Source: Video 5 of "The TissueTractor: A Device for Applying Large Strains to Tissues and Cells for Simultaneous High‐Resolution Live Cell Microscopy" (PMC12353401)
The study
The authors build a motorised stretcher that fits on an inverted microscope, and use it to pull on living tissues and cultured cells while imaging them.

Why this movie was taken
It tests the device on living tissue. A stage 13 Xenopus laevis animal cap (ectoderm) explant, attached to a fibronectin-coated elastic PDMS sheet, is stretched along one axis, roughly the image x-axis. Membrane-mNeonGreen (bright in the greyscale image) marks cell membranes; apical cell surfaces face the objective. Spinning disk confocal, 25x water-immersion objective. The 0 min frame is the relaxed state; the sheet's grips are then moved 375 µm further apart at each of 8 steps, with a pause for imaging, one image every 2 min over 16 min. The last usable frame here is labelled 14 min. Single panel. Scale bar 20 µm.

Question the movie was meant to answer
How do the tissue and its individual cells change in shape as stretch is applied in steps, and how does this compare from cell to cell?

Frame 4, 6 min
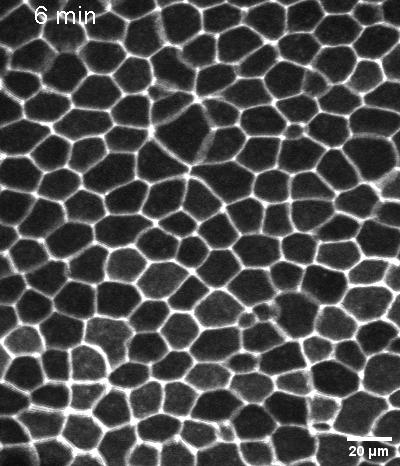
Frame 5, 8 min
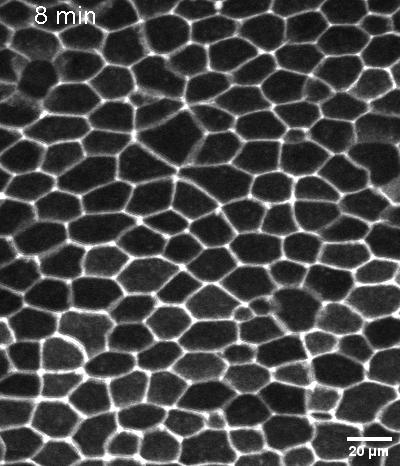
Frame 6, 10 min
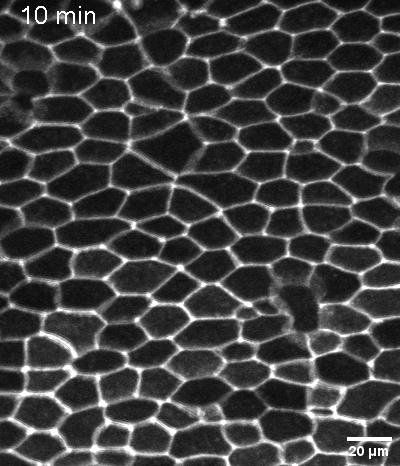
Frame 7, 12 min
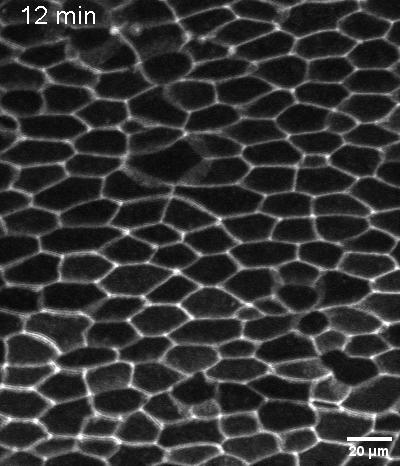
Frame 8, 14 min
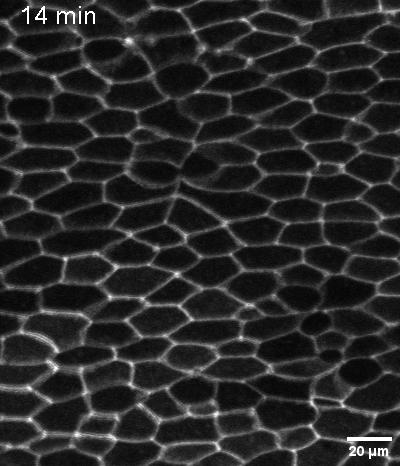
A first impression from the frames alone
Large cells round, notch and partition only in the later, high-strain half of the pull. Frames show five cells going from one dark apical profile to two between 8 and 14 min. None of the roughly 175 cells in view does so earlier. All five began larger than the median apex. Cytokinesis is the likeliest reading, but there is no DNA label. Earlier work on stretched Xenopus caps reported more mitotic entry. Partition within about 10 min of the first step is very early if strain triggers entry, so a more interesting option is that strain releases or speeds cells already in G2 or mitosis. Chance timing remains possible with only five events.

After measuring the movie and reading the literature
Five cells divide late during tissue pull
While a sheet of frog embryo skin was stretched for 16 minutes, five of about 175 cells, all larger than usual, each split in two between about 8 and 14 minutes; these look like ordinary cell divisions, and one movie without an unstretched control cannot show that the pull set their timing.

No test here can show that strain set the timing: there is no unstretched control, pre-stretch recording, replicate or DNA marker. What can be said is narrower.

Five of about 175 ectoderm cells in one explant go from one apical profile to two: the right-edge cell between 8 and 10 min, the upper-left cell by 10-12 min, the cell beside the tiny apices between 10 and 12 min, and the lower-right and diamond cells between 12 and 14 min. Two of the five are at the image border. All five were above the median area at 0 min, by 1.18 to 1.86 times. A split detector not told where to look recovered four and missed the upper-left cell. It is noisy: 11 of 15 hits were not accepted on inspection, mostly borders and labels. It returned no interior hit in the first four intervals, which agrees with viewing.

Cytokinesis is the best reading. Outlines notch or waist, then close as two. The authors agree for three of the five: Figure 3D labels them "D", cells that divided. They do not plot when or how often.

The late clustering is weak. Five of five after 8 min has a 3% chance if timing was uniform, with the cut chosen afterwards, and 1 in 8 for the three labelled cells. The empty last interval says little, because tissue strain had stopped rising. Five events exceed the published unstretched rate (p=0.019), four do not clearly (p=0.066), and the published early post-stretch rate fits (p=0.33); the comparison crosses stages and protocols.

Earlier commitment is the simpler account. Metaphase lasts about six minutes in this kind of epithelium, so cells cleaving at 8-14 min were probably near or in mitosis when the pull began. That is inference. Large size is usual for dividing cells with or without stretch. I also asked whether division axes were fixed before the pull; relaxed and stretched cell shapes predict them equally well (mean 18.4 and 18.8 degrees), so that idea is dropped.

The nearest paper I opened already reports, with controls, more division in stretched Xenopus caps, and another reports mechanical release from G2. What is left is a small, uncontrolled hint about minutes-scale timing. Histone-labelled explants filmed before and during the pull, beside unstretched ones, would decide it.

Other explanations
1. Strain raised mitotic entry or sped mitosis within minutes (about 15%). For: 5 of about 175 against 1.5 expected unstretched; 8.1%/h, the published early post-stretch rate, expects 3.8 (p=0.33). Against: four events give p=0.066; stage, strain protocol and field differ; no control; the movie was chosen because events were noticed. Not excluded.
2. A strain threshold releases cells held in late mitosis (about 5%, included in 1). For: 0 events in four intervals, 5 in the next three. Against: p=0.03 with a post hoc cut, 1/8 for the author-labelled cells. The empty last interval is uninformative because step strain was about zero.
3. Not division: overlap, intercalation, extrusion or focus (about 3% for PA, LR, DI; 10-15% for UL, RE at the border). For: no DNA label, hazy tilted membranes. Against: one waisted profile becomes two closed ones; 3 of 5 author-labelled.
4. Early divisions missed through saturation, labels or borders (about 5%). For: frame 1 saturation; hidden areas untested. Against: dark interiors are well outlined early and no interior split was found.

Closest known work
Nearest: PMC6381790 (passages read). Same: Xenopus caps on fibronectin-PDMS under uniaxial stretch; division rate rises (6.47 vs 3.22%/h, early phase 8.1%/h); dividing cells larger. Differs: controls, nuclear marker, single 35% step, stage 10 dissection. Left as new here: only an uncontrolled hint, 5 of about 175 cells, that cleavages fall late in a stepwise pull.
PMC7617330 (passages read): uniaxial stretch lowers Wee1 and sends G2-held epithelial cells into mitosis within about 1 h; same idea, other system, slower scale.
PMC5839792 (passages read): Xenopus metaphase 370-380 s, shorter with Wee1 inhibited or Cdc25 raised; spindles turn to the cell long axis; no stretch.
PMC5361196 (passages read): cytokinesis in Xenopus epithelium, no external stretch.
PMC11165716 (search abstract only): stress reorients divisions in metaphase, Drosophila.
PMC12571905 (search abstract only): says stretch promotes division via Piezo1.

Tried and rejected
Division axes set before the pull: daughter axes lie 3, 12, 9, 7 and 61 degrees (UL, RE, PA, LR, DI) from the relaxed long axis, mean 18.4 (p=0.009 against random), but 16, 34, 16, 27 and 1 degrees from the last long axis before notching, mean 18.8 (p=0.011), so the two cannot be told apart. UL at 10 min instead reads 72 degrees to the stretch axis, against 55 at 12 min. Angles are hand read and shapes nearly round. Alignment with the stretch axis is no better than random (mean 44.6 degrees, p=0.49).
Possible sixth event at the top edge (about x=105, y=45 at 12-14 min): two dark profiles either side of a hazy band, partly under the clock text; unresolved, not counted.
Eleven other detector hits: none accepted. My earlier draft said five had been inspected; six more have now been checked. A round cell under the scale bar at 0-4 min cannot be classified. A first registration run gave no output and was replaced by a check.

